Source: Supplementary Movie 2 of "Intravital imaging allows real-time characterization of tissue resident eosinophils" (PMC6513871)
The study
The authors use mice in which an eosinophil-specific CRE (eoCRE) switches on a fluorescent reporter (GFP or tdTomato) in eosinophils, and film these cells by intravital microscopy in several organs of living, anaesthetised mice, including the lung in health and in allergic airway inflammation.

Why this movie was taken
It is part of the baseline description of the lung, in a naive eoCRE+/-/tdTomato+/- mouse with no stimulation. The mouse is ventilated and the exposed lung is held under a suction window; the method reaches up to about 25 µm below the lung surface. Eosinophils express tdTomato (shown in cyan). The vasculature, including lung capillaries, is labelled with an injected anti-CD31 antibody (Alexa-488, shown in magenta). Alveolar spaces are unlabelled and appear black. Single panel; one image every 5 s for 10 min, played at 10 frames per second (50x real time). No clock or scale bar is visible in the frames supplied.

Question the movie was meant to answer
What do eosinophils in the unstimulated lung do over ten minutes, in position, shape and relation to the vessels?

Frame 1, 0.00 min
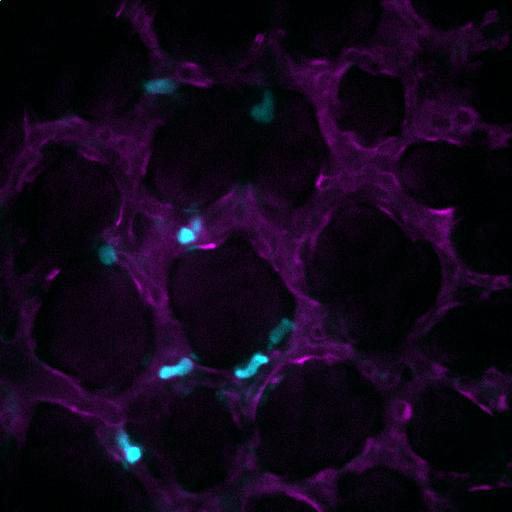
The subject is the gas-exchange surface of a living, resting mouse lung. Air-filled alveoli are separated by thin septa, and the anti-CD31 antibody outlines the endothelium of the dense capillary mesh within those septa. Alveolar capillaries are often narrower than a leukocyte, so from other work we know that granulocytes must deform to pass through and can linger there. A naive lung also holds resident eosinophils in its tissue, without allergen.

Here about eight eosinophils are scattered singly or in loose pairs, with no cluster that would suggest a local recruiting signal. Nearly all lie on or beside the septa. Several are stretched into rods or bent dumbbells along the alveolar wall, as expected of cells confined to a capillary or a thin strip of interstitium, though active crawling could produce the same shape. Others are rounder. The dimmer cells are probably deeper or partly out of focus; one seems to overlie an airspace but may sit in wall above or below this plane.

CD31 overlap alone cannot place a cell inside a vessel. The coming ten minutes test whether these cells stay put, crawl, change shape or are carried off by blood flow; a single frame cannot tell.

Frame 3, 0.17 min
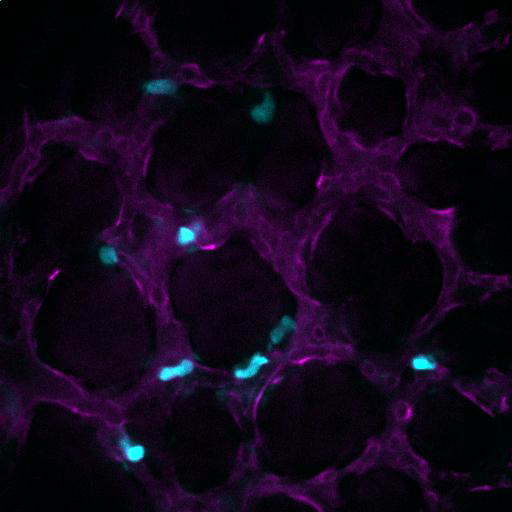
An eosinophil has been delivered to the alveolar wall and has stopped there, most likely a circulating cell brought in by the blood and held in a septal capillary. It is absent at the start, then fully present and bright within one 5 s interval, at a septal junction between alveoli away from the other cells. It is still there 5 s later, slightly shorter and plumper. Granulocytes crawl in tissue at roughly 10 µm per minute in other work, under 1 µm per interval, so crawling within the plane cannot easily explain this. It could have risen from deeper, but the surrounding CD31-labelled endothelium looks much the same, which argues against a focus shift.

Whether a narrow lumen or adhesion stopped it cannot be told from these frames.

The eight or so original eosinophils hold their positions and largely their shapes. So in the resting lung, stationary cells coexist with at least one new arrival.

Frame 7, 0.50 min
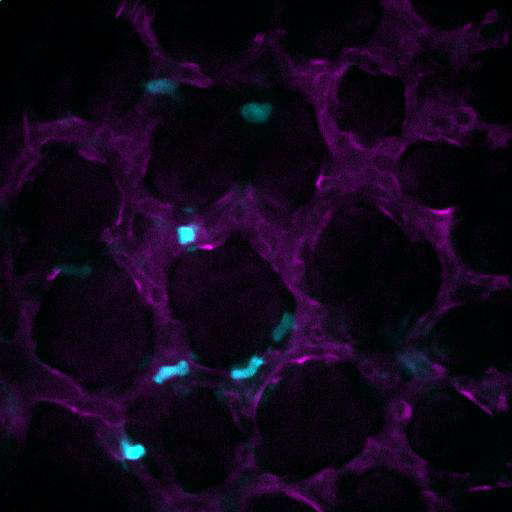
Two eosinophils give up their positions abruptly, showing that even a resting lung's stationary cells can be held only temporarily. The newly arrived cell spreads into an irregular shape and pushes out a small, bright knob over about 15 s, then largely leaves the plane within the next 5 s, leaving a faint haze. Its total stop was roughly 20 s. The haze may be the cell sinking deeper or moving during the scan.

At almost the same time, one of the original round cells disappears from its septal corner, and a thin, stretched cell appears about two cell diameters away along the same wall. If this is the same cell, as seems likely, it moved far faster than crawling. That suits a granulocyte deforming and being pushed by blood through a narrow capillary, though the lumen is not resolved.

The eosinophil overlying the airspace draws in its tail and rounds up nearly in place, probably active reshaping. The others stay put, and the CD31-labelled endothelium is steady, arguing against a general focus shift.

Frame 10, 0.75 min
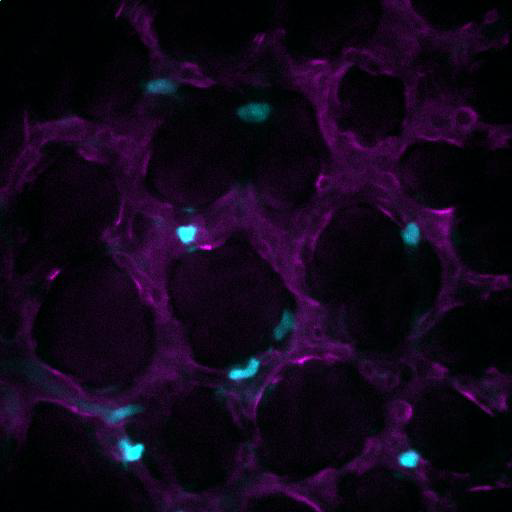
The eosinophils are trading places in the resting septal capillaries, with brief stops ended by sudden jumps, which fits transport by blood. The clearest case is a bent dumbbell cell that held the same septal site from the start until 0.67 min. Within 5 s it is gone, and a blurred, elongated cell lies about two cell lengths away in a wider channel bounded by CD31-labelled walls, with a faint streak along the channel. If this is the same cell, it was probably released from a capillary into a larger vessel and smeared by moving during the scan. A different passing cell remains possible.

The thin, stretched eosinophil also leaves within one interval. As the haze left by the first arrival vanishes, a bright cell lodges farther along the septa and stays at least 10 s, perhaps the same cell re-arrested rather than one sinking deeper. Another eosinophil appears on an alveolar wall at 0.75 min.

Other eosinophils hold their positions, and the steady endothelium argues against a focus shift.

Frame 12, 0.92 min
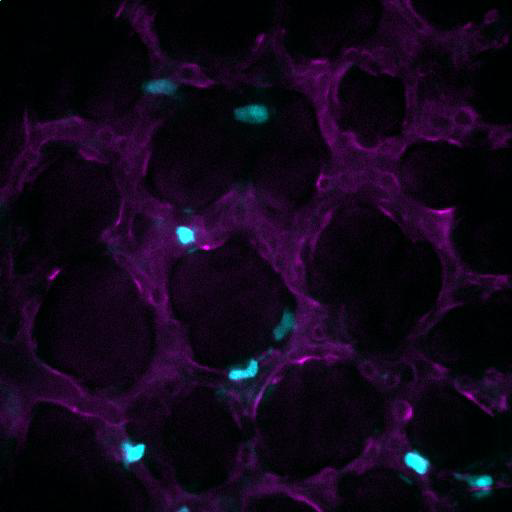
Eosinophils now seem to share one capillary route in turn, as expected if narrow segments briefly hold each cell before blood pushes it on. At 0.83 min a second bright cell arrives right behind the one lodged in the septum at 0.75 min, almost touching it. Within 5 s only one cell remains there, elongated and slightly farther along, while another with streaked edges appears about three cell lengths onward along the same septum. The likeliest reading is that the first cell was released and the newcomer took its place. However, the newcomer could have passed through a parallel capillary, and identical labels cannot settle it.

Two other stops were short: the eosinophil seen on an alveolar wall at 0.75 min and the blurred cell in the wider channel are both gone by 0.83 min, supporting fast transit.

The remaining long-stay eosinophils, including the bent cell and its dim neighbour, barely move. The steady endothelium suggests local release of individual cells rather than tissue motion.

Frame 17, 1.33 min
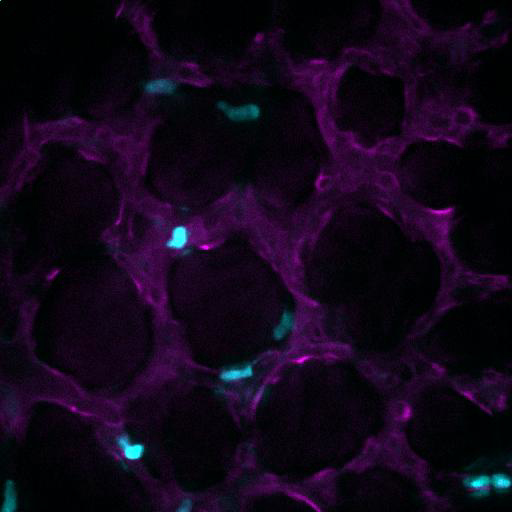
Two kinds of eosinophil movement now separate in the resting lung: abrupt transfer along a capillary route and slow active reshaping. The cell lodged in the septum stays there about 25 s, changing shape slightly, until 1.25 min. Meanwhile the cell ahead advances about one length by 1.17 min. At 1.33 min the lodged cell is gone, and a cell sits just behind the leader, almost exactly where the leader had paused. The lodged cell has most likely been released and halted at the same spot. This strengthens the case for a shared route with fixed holding points, probably narrow segments, though identity remains inferred.

The long-stay cells are not inert, as earlier intervals suggested. The bent cell straightens into a rod and creeps along its alveolar wall, while the eosinophil overlying the airspace gradually extends a process and shifts toward it. Such gradual changes suit crawling, probably actin-driven. Two dimmer cells stay put against steady endothelium, arguing against tissue drift. Another elongated eosinophil appears at the edge of view at 1.33 min.

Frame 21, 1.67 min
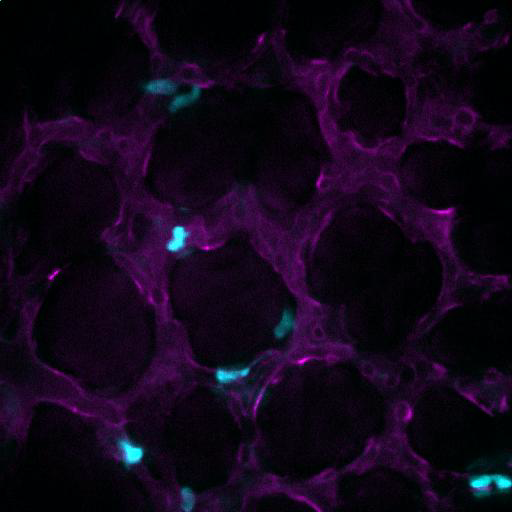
An eosinophil appears to squeeze through a tight spot and then be swept onward. The cell overlying the airspace lengthens its thin process over 15 s while its bulk shifts forward, until by 1.58 min it is a dumbbell with two nearly equal ends. Five seconds later that site is empty, and a similarly dim, curved cell lies about one cell length ahead against the septum, beside a stationary eosinophil. If this is the same cell, slow deformation followed by sudden release suits passage through a capillary narrowing under blood pressure, in septal wall outside this plane. My earlier reading of its process as probable actin-driven crawling was therefore too confident; active shape change may still contribute.

The elongated cell at the edge of view is gone within 5 s, another brief stop. Meanwhile a dim, rod-like eosinophil edges into view gradually along a lower septum, too slowly to be carried freely by blood. Elsewhere cells are held: the rod-shaped one creeps slightly along its wall, the bright lower cell keeps its blurred septal tail, and the close pair reshapes without advancing. The steady endothelium argues against a focus shift.

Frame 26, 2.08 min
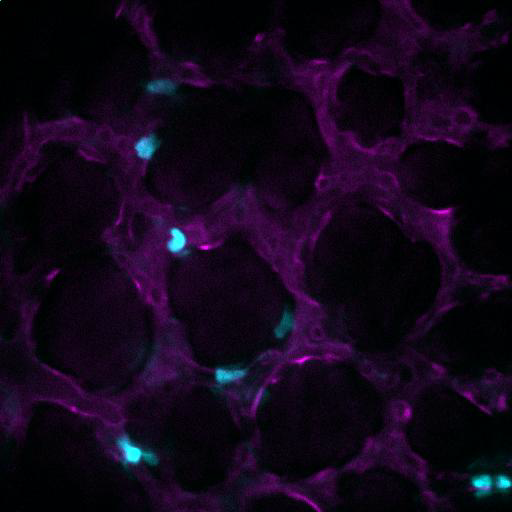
The eosinophil that squeezed forward by 1.67 min appears to repeat the manoeuvre, so passage through the septal capillaries proceeds in stop-and-go steps. It turns slowly toward the adjoining alveolar wall and draws out into a dumbbell by 2.00 min. Five seconds later that site is empty, and a rounder, brighter cell sits about two cell lengths along the wall. If it is the same cell, it probably escaped a narrowing, recoiled in a wider segment and came closer to the focal plane.

Another eosinophil passes without a lasting stop: a haze beside the bent septal cell at 1.92 min is followed by a stretched, tailed cell down a CD31-bounded channel at 2.00 min, which is gone by 2.08 min. This looks like blood-borne transit.

Lower down, a dim eosinophil seems to advance in two steps along an alveolar wall and halt by 1.83 min against a bright, held cell, perhaps blocked by it. The bent cell only changes shape in place, and the other held cells scarcely move.

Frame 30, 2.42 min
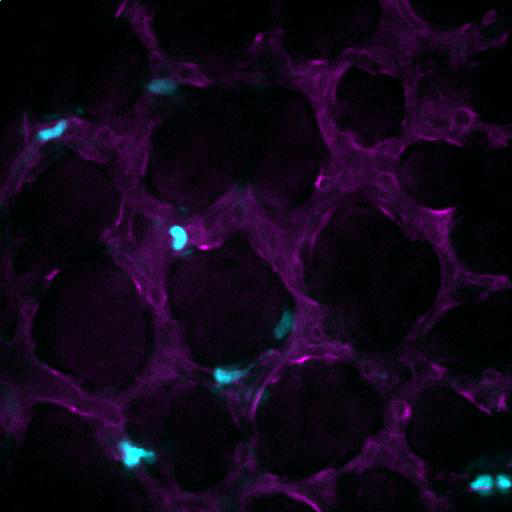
The mobile eosinophil continues its stop-and-go passage through the septal capillaries, probably held at narrow points and then pushed on by blood. It leaves the alveolar wall within 5 s, and a smaller, dimmer cell appears about two cell lengths farther along the connecting septum. That cell stays about 10 s, drawing out slightly with a faint haze at its leading side. By 2.42 min its site is empty and a bright rod lies another two lengths or so along the same septum, aligned with its CD31-labelled walls. If this is one cell, its jumps are too fast for crawling. The rod shape suits a narrow lumen, and the brightening suggests it came closer to the focal plane. A replacement by another cell remains possible.

Elsewhere, eosinophils reshape without leaving: the bent cell shifts its curve in place, and another draws out a tapered tail along the septum. The contacting pair stays together, so the dim follower has still not passed its bright neighbour. The endothelium remains steady.

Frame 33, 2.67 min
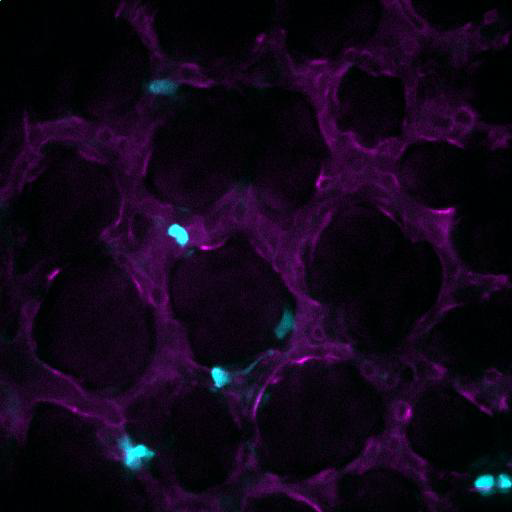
The mobile eosinophil leaves its septal stop within 5 s, ending its visible run along the wall: it is a bright rod at 2.42 min and absent at 2.50 min. The CD31-labelled endothelium it occupied is still sharply in place, and no matching cell appears elsewhere. Blood has therefore probably carried it out of the field or into a deeper vessel, though sinking from the plane would look the same. The vacant site stays empty to 2.67 min, so no follower takes it this time.

The held eosinophils instead deform slowly. The one with a tapered tail gathers its body into a compact mass, shifting slightly away from the tail, while the tail lengthens into a fine thread along the septum. An adherent rear being stretched, or a process caught in a narrow capillary, would fit; these frames cannot distinguish them. The bent cell draws in its lower end and shortens into a tilted rod by 2.50 min, then holds that form. In the contacting pair, the bright cell spreads over its dim neighbour, whose outline becomes hard to separate, while two dim cells on the alveolar walls barely change.

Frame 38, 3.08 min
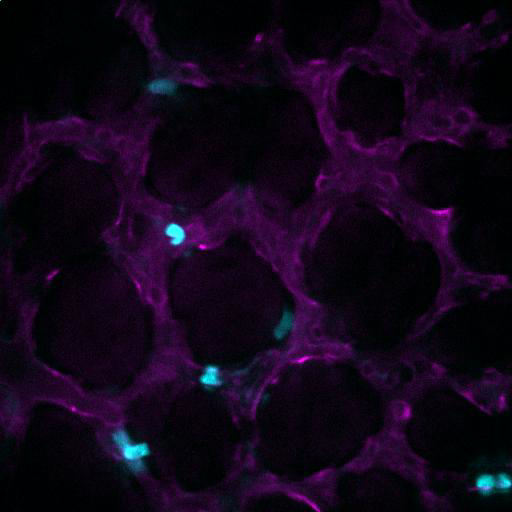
For these 25 s, the eosinophils only reshape and creep: no cell is delivered or carried off, so traffic through these resting capillaries is intermittent.

The tailed eosinophil draws its body away from its thread by less than half a cell width, becoming blocky and then two-lobed. This gradual shift suits crawling, though slow passage through a tight lumen is possible. Its thread dims in place along the septum rather than visibly reeling in, while the body stays bright, so bleaching is unlikely. The thread may be thinning, emptying of cytoplasm or slipping out of focus; detachment is not resolved.

The bent cell curls into a hook at its fixed site, so it is still deforming while held. In the contacting pair, two cells now overlap and cannot be told apart: the bright body lies on the airspace side, where the dim follower had stopped, while a blurred signal runs along the septum on both sides of it. One side of that blur was already the bright cell's tail before the follower came. The follower may have slid past while the original cell settled deeper in the septum, or the original may have shifted over the follower. Either weakens simple blockage. The dim cells on the alveolar walls and the paired round cells stay put.

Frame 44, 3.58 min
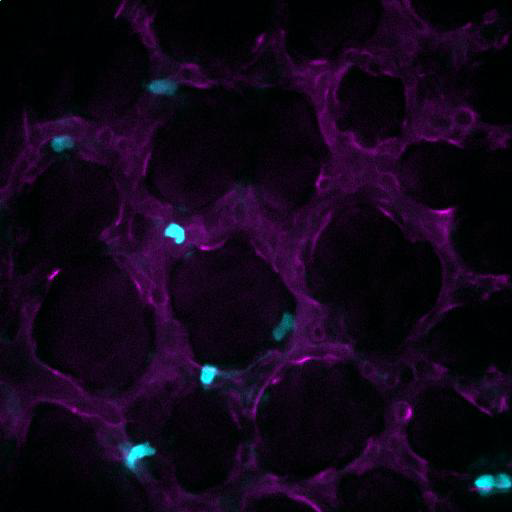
Traffic through the resting capillaries resumes after nearly a minute without an arrival or departure. At 3.42 min a long, wavy tdTomato streak runs from the dim, held eosinophil on the upper alveolar wall into the adjoining septum. Five seconds later the held cell is unchanged, and a two-lobed cell sits several cell lengths away in that septum. It then shifts only about half a length and rounds up by 3.58 min. Most likely a second eosinophil was swept past the held one and slowed at a narrower site. It follows the same septum that the stop-and-go cell took about a minute earlier but halts between that cell's stops, so cells share the route without all stopping at one fixed point. The held cell probably adheres or occupies a side branch, and the capillary mesh allows bypass. The streak may be true stretching or movement during the scan.

In the overlapping pair, the septal blur on one side of the bright body fades by about 3.42 min, while a faint haze remains on the other, so one cell is probably shifting within the septum or deeper. The hooked cell and the tailed cell only reshape in place, the last becoming compact again.

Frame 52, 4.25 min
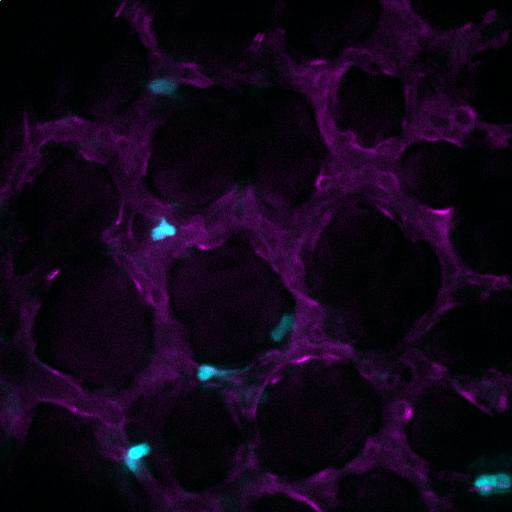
The eosinophil that had just slowed in the upper septum moves on, so its halt was another short capillary stop. It is rounded and nearly stationary through 3.75 min, then gone by 3.83 min, with the CD31-labelled endothelium around it unchanged. Blood probably carried it away, though no onward position is seen and a move below the plane remains possible. The site stays empty to 4.25 min.

The hooked eosinophil now does more than reshape in place. It unfolds into an arch, then a horizontal two-lobed body by about 3.92 min, and by 4.25 min has crept nearly half a cell length along the septum. From about 4.08 min it raises a small point from its side, which is sharper at 4.25 min. This gradual pace suits active crawling and probing, probably actin-driven, although slow yielding to the vessel walls could contribute.

The tailed eosinophil tapers again and its thread is clearer along the septum, so the earlier dimming was not lasting detachment. The two dim wall cells stay put.

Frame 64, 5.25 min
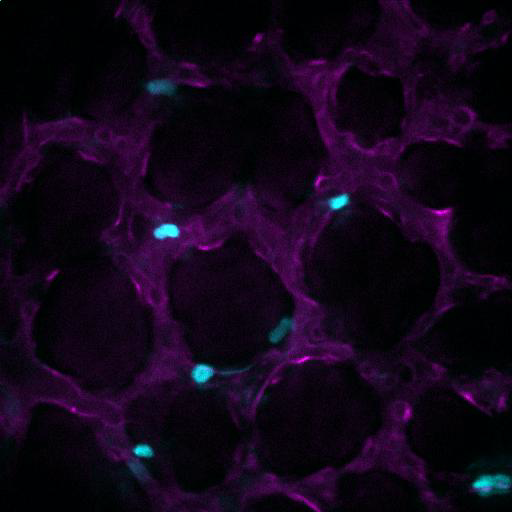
After more than a minute without visible traffic, blood apparently delivers another eosinophil to the resting septa. The junction beside the large alveolus is empty at 4.92 min; by 5.08 min it holds a bright cell with a small knob, which has drawn in by 5.25 min while the body barely moves. Arrest followed by rounding up suits lodging in a septal capillary, though arrival from a deeper vessel is equally possible.

The formerly hooked eosinophil broadens its side point into a wedge, keeps it until about 4.92 min, then withdraws it and returns to a two-lobed form almost in place. This reversible protrusion supports active probing, probably actin-driven, without committed migration.

The tailed eosinophil gathers its tapered base into a round body, creeping slightly farther from its thread, which persists as a finer strand; its rear is probably still anchored or caught. The overlapping lower pair comes apart: a compact bright oval separates onto the airspace side and by 5.25 min lies mostly clear of the CD31-labelled septum, leaving a dim, deeper-looking streak within it. Which of the two was the earlier follower cannot be told. The dim wall cells stay put.

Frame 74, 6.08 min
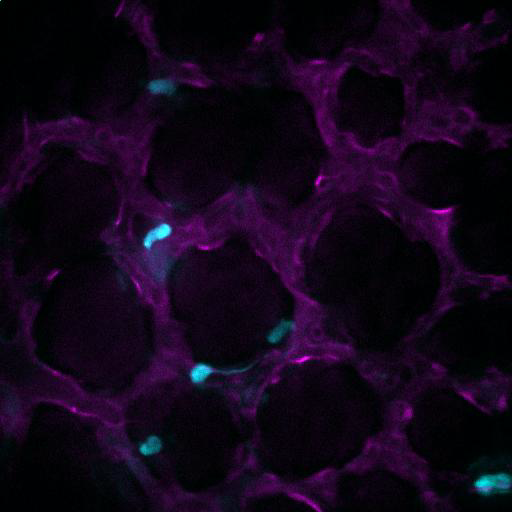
The eosinophil delivered by 5.08 min is held at its junction for about 50 s, then released. By 5.42 min its in-plane body has shrunk to a small bright core with a haze on one side, so much of it probably lies in a branch above or below this plane. It persists until 5.92 min and has left by 6.00 min, while nearby endothelium is unchanged, favouring onward transport by blood. At 6.08 min a broad haze appears beneath the formerly hooked eosinophil, probably a cell out of focus; linking it to the departed one would be a guess.

The formerly hooked cell tilts and, by 5.83 min, extends a narrow process toward the descending septum, resuming slow, probably actin-driven probing in a new direction. The tailed cell hardly advances, yet its thread becomes clearer and its body tapers toward it, supporting an intact, anchored or caught rear. The lower oval cell dims, becomes two-lobed and shifts until by 5.92 min it no longer overlaps the CD31-labelled septum but lies over the adjoining airspace. It may be in a capillary of the alveolar wall outside this plane, as the earlier cell over an airspace seemed to be, or in tissue or the air space itself; CD31 here cannot decide. The dim wall cells stay put.

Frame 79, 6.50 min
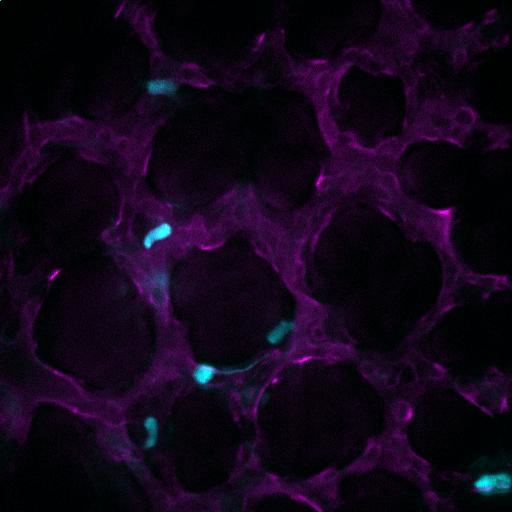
The lower eosinophil on the airspace side now advances gradually rather than only changing shape. From 6.08 to 6.42 min it stretches from a compact two-lobed body into a curved rod alongside the septum, still clear of its CD31 label. By 6.50 min its trailing end has narrowed and drawn up behind it, so the whole cell has advanced about half its length, away from the dim streak left in the septum. Front extension followed by rear retraction, without a jump, would suit actin-driven migration; slow yielding to flow in an unseen capillary above or below the plane would look the same.

The deep haze beneath the formerly hooked eosinophil does not clear, as my earlier "passing" would have implied for a cell swept through. It shifts slowly down the septum and becomes more compact, probably a slow or held cell below the plane. The formerly hooked cell smooths into a rod without extending its process further.

The tailed cell rounds up and stops moving away, perhaps shifting slightly back toward its intact thread, consistent with a tethered rear. No cell clearly arrives or leaves, and the dim wall cells stay put.

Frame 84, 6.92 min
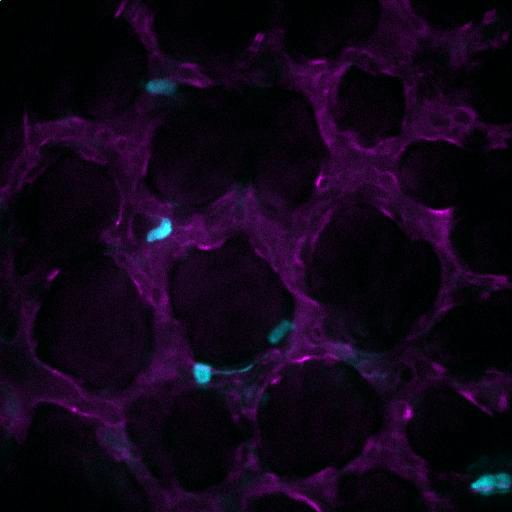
The lower eosinophil abruptly leaves its place beside the septum. Its trailing end draws up by 6.58 min, leaving a rounded body with a short tail, and by 6.67 min the site is empty and remains so. That jump after slow elongation resembles the earlier squeeze-and-release steps, so slow yielding in a narrow, unseen capillary followed by release into blood now fits at least as well as active migration. Departure out of the plane is also possible.

The deep eosinophil beneath the formerly hooked cell slides down the septum, lengthening by 6.75 min, then fades and is gone by 6.92 min. It was probably in slow transit rather than firmly held. A new haze in the septum beyond the tailed cell at 6.92 min may be another deep cell, while the dim streak in the lower septum has become faint and spread out.

The tailed cell's body stays put and its thread keeps its length, only varying in brightness along its course. The formerly hooked cell contracts and bends almost in place; the dim wall cells remain held.

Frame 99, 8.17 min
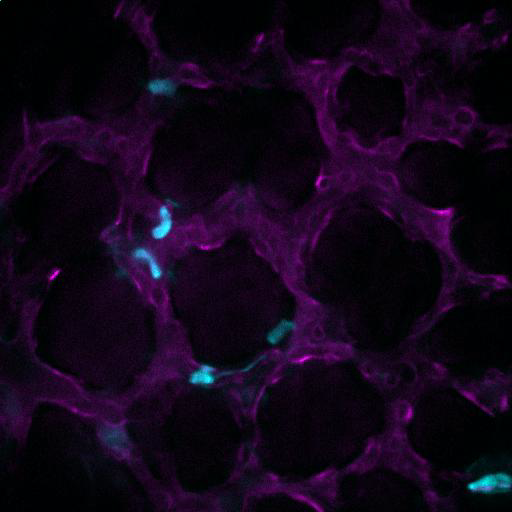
Eosinophils continue to pass through the resting capillary mesh, and three seem to travel partly below the plane. The haze beyond the tailed cell at 6.92 min gives way within 5 s to a small, bright cell farther along that septum. It dims almost in place through 7.50 min, becomes a haze and is gone by 7.75 min, which fits another short capillary stop, if it is the same cell.

A haze gathers beside the formerly hooked eosinophil from about 7.42 min. At 8.08 min it vanishes as a sharp, curved cell appears in the descending septum just below, most likely the deep cell pushed into a superficial capillary, though a fresh arrival is possible. The formerly hooked cell persists separately, turning upright and becoming two-lobed.

In the lower septum, the faint deep signal left by the former pair shifts over tens of seconds, about one cell length, and brightens inside a wide channel rimmed by CD31 by about 7.7 min, then stays there. A cell apparently framed by endothelium is among the better evidence here for an intravascular position, though depth blur limits it.

The tailed cell's thread becomes visible farther along the septum while its body widens slightly away from it, consistent with a still-tethered rear. The dim wall cells stay put.

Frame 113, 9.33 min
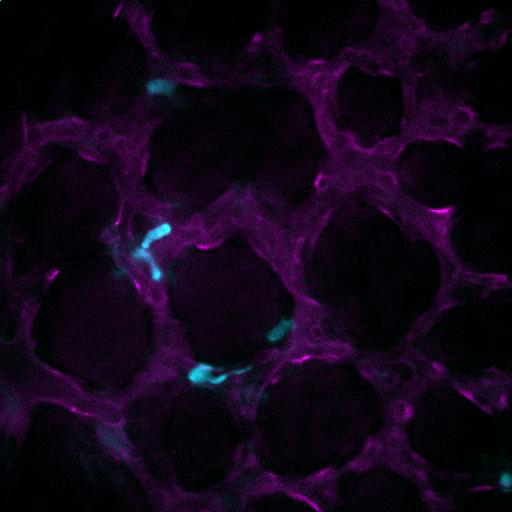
The tailed eosinophil is now withdrawing the thread that had trailed behind it for several minutes. Between about 9.00 and 9.33 min the thread's far end retreats along the septum by roughly half a cell width, while the part nearest the body thickens and the body hardly moves. Thickening argues against simple focal loss: cytoplasm is probably being drawn in after an adhesion let go or the process slipped free, perhaps by actomyosin contraction. My "still-tethered rear" no longer holds for its far end.

The pair of eosinophils that halted side by side at the edge of view by 1.33 min finally breaks up after more than seven minutes. One extends toward a nearby septal junction, separates by 8.75 min, slides about one cell length and draws into a dumbbell at 9.08 min; 5 s later it is gone, while its partner remains. Long holding can therefore end in the same stretch and abrupt release seen in brief stops, probably into flow.

The formerly hooked eosinophil draws in its upper lobe, tilts, and by 9.17 min extends a tapered end that meets the cell in the descending septum, which has barely moved for over a minute. The approach suits slow probing, though apparent contact could be overlap in depth. The dim wall cells and the deep cell in the wide channel stay put.

